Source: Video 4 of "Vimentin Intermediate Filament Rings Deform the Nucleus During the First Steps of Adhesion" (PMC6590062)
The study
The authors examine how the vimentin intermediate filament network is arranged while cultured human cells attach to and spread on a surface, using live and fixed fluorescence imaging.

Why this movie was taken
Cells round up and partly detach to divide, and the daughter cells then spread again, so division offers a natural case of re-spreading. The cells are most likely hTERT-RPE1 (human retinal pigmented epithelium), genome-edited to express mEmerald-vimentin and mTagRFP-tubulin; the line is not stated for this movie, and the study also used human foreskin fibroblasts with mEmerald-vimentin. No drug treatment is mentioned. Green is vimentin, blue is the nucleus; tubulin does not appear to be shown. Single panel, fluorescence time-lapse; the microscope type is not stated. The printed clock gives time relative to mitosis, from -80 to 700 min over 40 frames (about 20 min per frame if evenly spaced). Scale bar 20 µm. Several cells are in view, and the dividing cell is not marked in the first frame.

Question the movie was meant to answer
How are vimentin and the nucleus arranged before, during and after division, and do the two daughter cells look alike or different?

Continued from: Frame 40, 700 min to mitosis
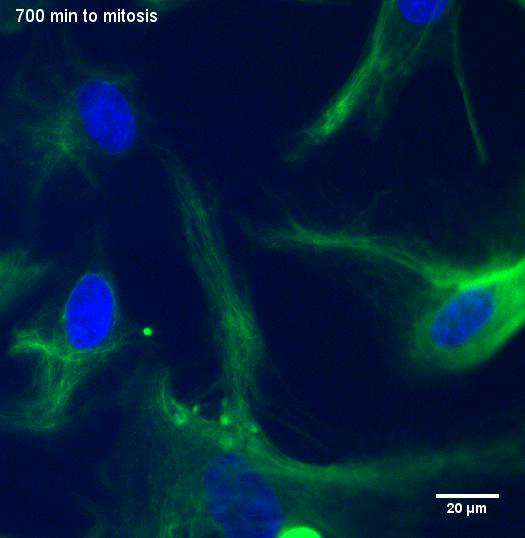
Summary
Vimentin links the nucleus to the cytoplasm and is remodelled as cells round up, divide and re-spread. At -80 min the dividing cell had a perinuclear network and two long processes. By 0 min it had retracted into a ball, with vimentin massed beside compact chromatin. Within 20 minutes there were two daughters, and the one formed beside this cap held about 2.6 times more vimentin signal by 80 min. By 80–120 min both were re-spreading, one nucleus nearly fully caged and the other capped on one side. The poor daughter's nucleus passed its network by 180 min, trailed it with vimentin behind until about 320 min, and followed a leading fan from 400 min. From 200 to 320 min vimentin strands, probably loops, crossed and creased this nucleus. The caged daughter polarised its vimentin forward while still bordering its nucleus. The sisters met briefly near 280 min, then dispersed. The poor daughter stayed mostly one-sided at 700 min. An older daughter at the field's edge was also one-sided, then became caged by 360 min. Filaments are probably repositioned by microtubule motors and actomyosin, neither of which is shown.

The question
Partly answered. Before division (-80 to -40 min) vimentin surrounds an oval nucleus and fills the processes; at 0 min it gathers to one side of condensed chromatin. Afterwards the daughters clearly differ: 120 and 280 min show one caged nucleus with a smooth outline and one with a one-sided network and, at times, strands across an irregular nucleus. At 420 min the difference remains but is smaller, as the caged cell's vimentin has shifted forward and a band crosses its nucleus. Whether it lasts is unknown, because the probable caged sister is mostly out of view from 480 min. Rounding hides filament state at mitosis, cell thickness and saturation limit comparison of amounts, and one fully followed division cannot show how common this asymmetry is.

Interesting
First, the mitotic cap lay on the side of the vimentin-rich daughter (0–80 min), so pre-division polarity might bias inheritance. Confidence is moderate to low from one division; the older edge pair had vimentin massed at both outer ends (-60 min). Confocal volumes of many divisions, on patterned adhesion sites that set the division axis, would test it.

Second, vimentin and nucleus slide past each other. The poor daughter's nucleus overtook its network between 140 and 180 min, during its fastest movement, and in a neighbour a vimentin band swept from the trailing toward the leading end of the nucleus (420–520 min), moving faster than the nucleus. The events are clear, the causes are not. Imaging actin, tubulin and centrosome, with myosin or dynein inhibition and vimentin knockout, would separate pushing, pulling and restraint.

Third, the poor daughter's nucleus creased at 200–320 min, exactly while vimentin strands crossed it, and was smooth by 340 min once they had gone, although its vimentin was still one-sided and a neighbour still close. The older daughter's nucleus was notched under a similar band at 320 min. Constriction by vimentin loops is therefore a better guess than lack of a cage, with moderate confidence, since later strands crossed nuclei without creasing them. Live lamin and vimentin imaging in three dimensions, with vimentin or plectin removed, would test it.

